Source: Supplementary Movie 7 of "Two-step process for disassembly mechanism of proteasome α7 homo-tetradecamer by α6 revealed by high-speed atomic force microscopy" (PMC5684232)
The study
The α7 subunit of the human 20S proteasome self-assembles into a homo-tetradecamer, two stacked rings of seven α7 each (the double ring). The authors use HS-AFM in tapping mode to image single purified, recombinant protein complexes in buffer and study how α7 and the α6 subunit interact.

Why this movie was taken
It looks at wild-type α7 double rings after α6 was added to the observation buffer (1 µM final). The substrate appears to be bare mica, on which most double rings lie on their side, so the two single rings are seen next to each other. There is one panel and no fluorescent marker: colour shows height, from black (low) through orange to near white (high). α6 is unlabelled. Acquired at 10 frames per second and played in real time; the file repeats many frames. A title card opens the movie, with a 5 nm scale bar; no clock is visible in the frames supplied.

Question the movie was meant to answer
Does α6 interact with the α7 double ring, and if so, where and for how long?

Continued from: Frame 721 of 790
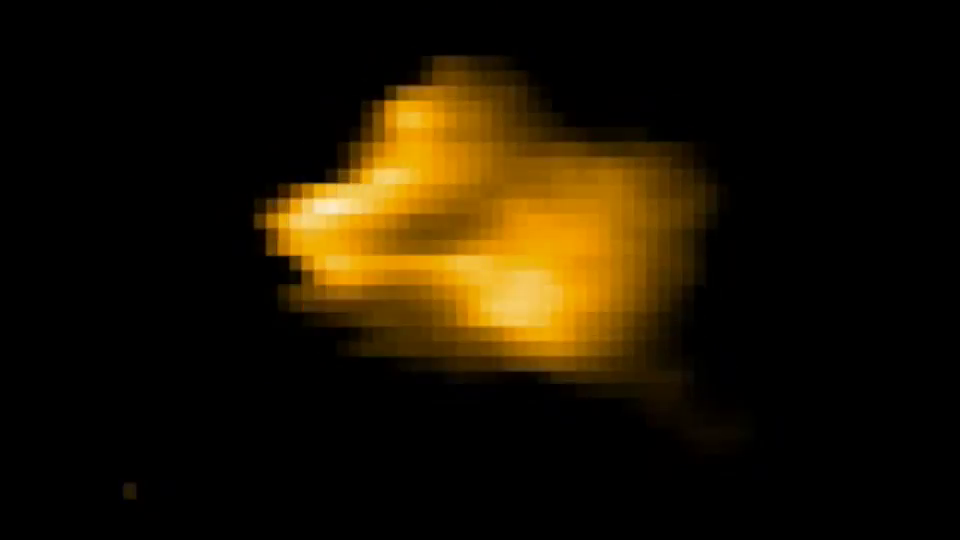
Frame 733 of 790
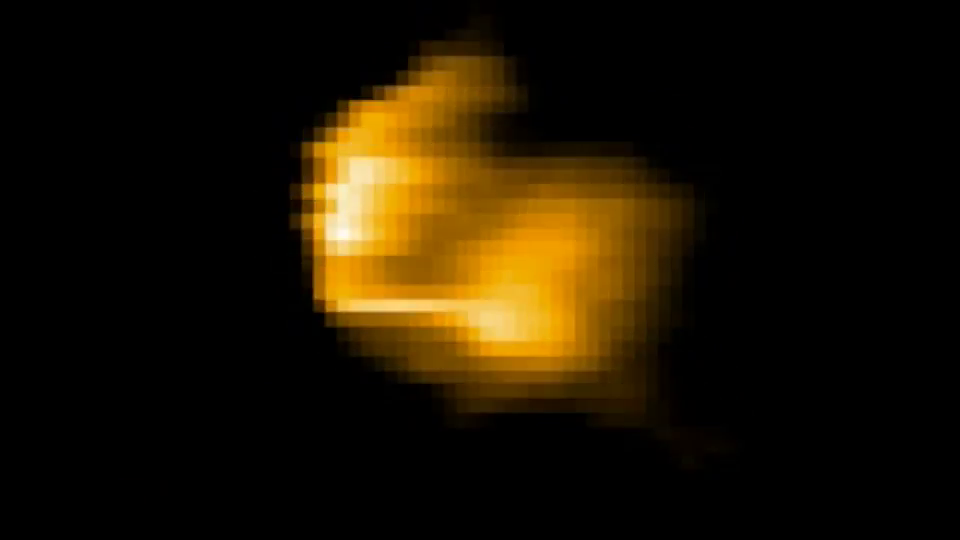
The α7 double ring steadies into its loosened form, with the rings apart but still connected. By the next image the taller ring had regained one high, continuous crest. It kept this crest through the following views, so the broken, jutting shape was a momentary swing or scan disturbance, and my idea that few contacts remained to steady the ring now looks too strong. The groove between the rings then ran down to the former junction, with no obvious visitor, while intermediate-height material still linked them.

Now a bridge nearly as high as the lower ring's peak crosses the junction end on about one scan line, with a low pit behind it. An α6 touching both rings for only milliseconds could do this, and a narrow bridge stood near there before. However, a similar single-line streak crossed the lower ring's outer side earlier in this interval, away from the cleft, so tip instability or α7 motion is at least as likely. Dissociation is still not shown.

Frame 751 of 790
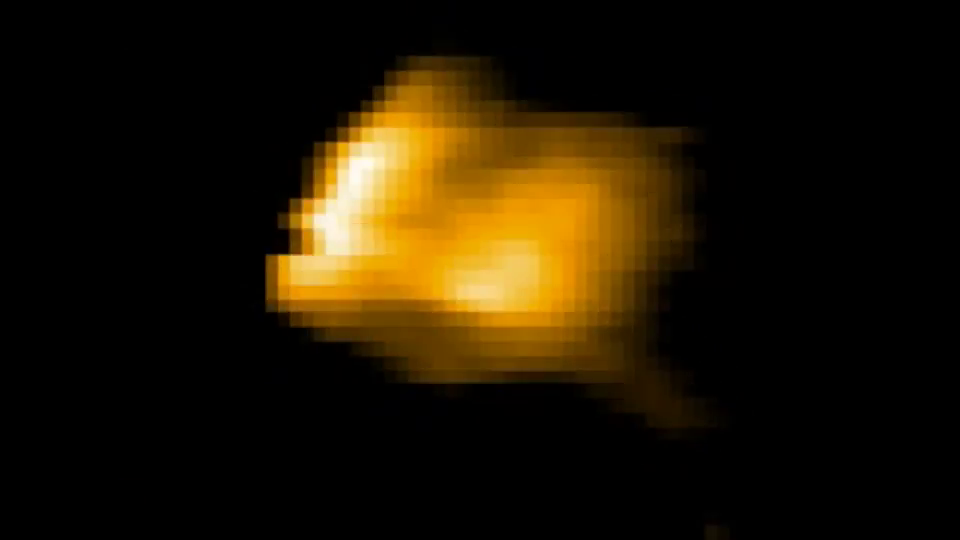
The loosened α7 double ring takes one brief visitor at the cleft's mouth, then holds together while the taller ring begins to pivot again. The single-line bridge at the junction was gone by the next image. In that same image, a band nearly as high as the taller ring's crest reached across the mouth and ended abruptly over a pit. It spanned several scan lines and adjoined the taller ring, like earlier visits, so a weakly held α6 leaving mid-scan fits, though an inward flick of α7 could do the same. It was absent in the following images, over roughly 0.4 s.

The groove near the junction then became shallower, with both crests still distinct, so the rings probably regained some contact there. Now the taller ring leans, its junction end jutting outward with a sharp step between scan lines, much as before its last swing. The steadiness I described was therefore temporary. Intermediate-height material still joins the rings, so repeated visits and rocking have not yet separated them.

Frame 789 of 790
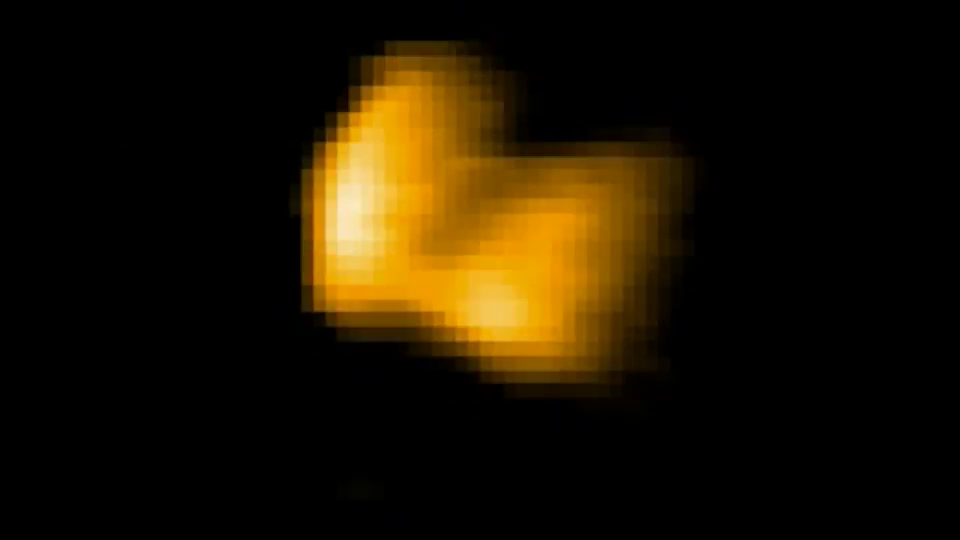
The double ring fills its cleft twice more, empties it each time, and ends the movie joined with its V open. Soon after the last note, intermediate-height material spread from the taller ring across most of the cleft, and the junction filled into a continuous arc. One image later, material still arched over the mouth above a pit, and then it was gone, so it held for roughly 0.2 s. An α6 visit fits, but both crests also changed shape, so α7 tilting could explain much of it.

The taller ring then leaned outward again and its free end became ragged, as if moving under the tip, before it steadied over about half a second with its junction end back against the lower ring. In the image just before the last, material again filled the cleft to its mouth, crossed by a narrow bridge nearly as high as the rims. It has gone now, about 0.1 s later. This visitor came to rings that had already closed up at the junction, so the cleft takes material in the tighter form as well as the loose one, and the loosening itself was reversible.

Overall, the recurring fillings favour weak α6 docking between the rings, mostly for about 0.1 s but once for about 0.7 s. Unlabelled α6 and no α6-free comparison here leave α7 flexing open. Dissociation was never seen.

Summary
Two heptameric α7 rings, held together by inter-ring contacts, lie on their sides with a V-shaped cleft between them. No clock is shown, but each image lasts three file frames, about 0.1 s, so the movie covers roughly 23 s after the title. At frame 1 the cleft is open. At 93 material bridges its mouth for one image. After shorter fillings, the longest one runs from about 175 to 193, some 0.7 s, and is gone at 195. From then until 577 the cleft fills repeatedly, almost always for a single image (for example 205, 237, 277, 411, 457, 537, 571). This fits α6 touching α7 surfaces exposed by the splay and leaving quickly, probably because it makes few contacts.

From 577 the interface also loosens: the crests move from about 5.8 nm apart to about 7 nm for much of the next 3–4 s. The rings crowd together at 585, reopen by 595, nearly part at 681 and recover in one image, loosen again at 697 and snap together at 699. They fill with a rearranged geometry at 709–711. The taller ring swings at 721 and 751. The cleft fills again at 735, 757–759 and 787. By 789 the rings are joined at one end with the V open and the crests about 6 nm apart. They never visibly separate.

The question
Partly answered. Material repeatedly occupies the cleft and leaves, as expected if α6 docks there weakly. Depending on the height cut-off, the mouth is filled in about 15–22% of images, in some 22–37 episodes. Most last one image, so visits shorter than 0.1 s are blurred or missed; the longest lasts about 0.7 s. If every filling were one α6 at 1 µM, this would mean an arrival rate near 10⁶ M⁻¹s⁻¹ or somewhat above and a mean stay of about 0.15 s. That is plausible for a weak, micromolar contact, but some fillings are surely α7 motion. The clearest support is 93, 175–193, 411 and 571; at 585, 699 and 709–711 the rings move too.

α6 is unlabelled and this movie has no α6-free comparison. Cryo-EM of α7 alone found a minority of double rings open by about 40° and touching at one end (PMC8123668), so the V itself does not need α6. Native mass spectrometry detected fourteen α7 with one α6 (PMC6539845), so α6 can bind the intact double ring. In the companion movie of cross-linked α7-S96C, titled as non-binding of α6, the double ring stays compact and no cleft opens, as expected if access depends on the rings parting. Cross-linking stops both ring motion and access, so it cannot separate α6 docking from α7 flexing. One complex gives no reliable lifetime, and α6-driven dissociation is not shown. In solution, α6 and α7 reached equilibrium within 60 min (PMC4677347), so no splitting in 23 s does not argue against it.

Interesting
1. The inter-ring interface may act as a reversible hinge: it loosens around 577, 643–681 and 697, yet is rejoined at 789. Companion movies show other α7 double rings wobbling, and one pair parting and rejoining. Opening could expose α6-binding surfaces. The motion is fairly certain; its cause is not, since tapping could drive it. The longer loosening begins about 0.2 s after a clear visitor (571), but that is one case. Test: vary tapping force with and without α6, and count loosenings after visits.

2. Several fillings (193, 411, 537, 571, 735) are most continuous with the taller ring, so α6 may dock on one ring's inner face rather than bridge both. Confidence is low to moderate, because ring tilt or scan direction could bias this. Test: rotate the scan, use a size-tagged α6, and mutate the exposed α7 face.

3. Two low bodies come and go outside the cleft. One recurs at the lower ring's outer corner and is faint or absent at other times, including 789. The other appears beyond the taller ring at 195–201, starting in the very image in which the longest filling vanishes, and again at 295, 319 and 697. Either could be α6, a loose α7 part or mica-bound protein; confidence in identity is low, and the match in time at 195 is a single coincidence. Test: titrate α6, compare with an inert protein of similar size, and ask whether bodies appear more often just after the cleft empties.

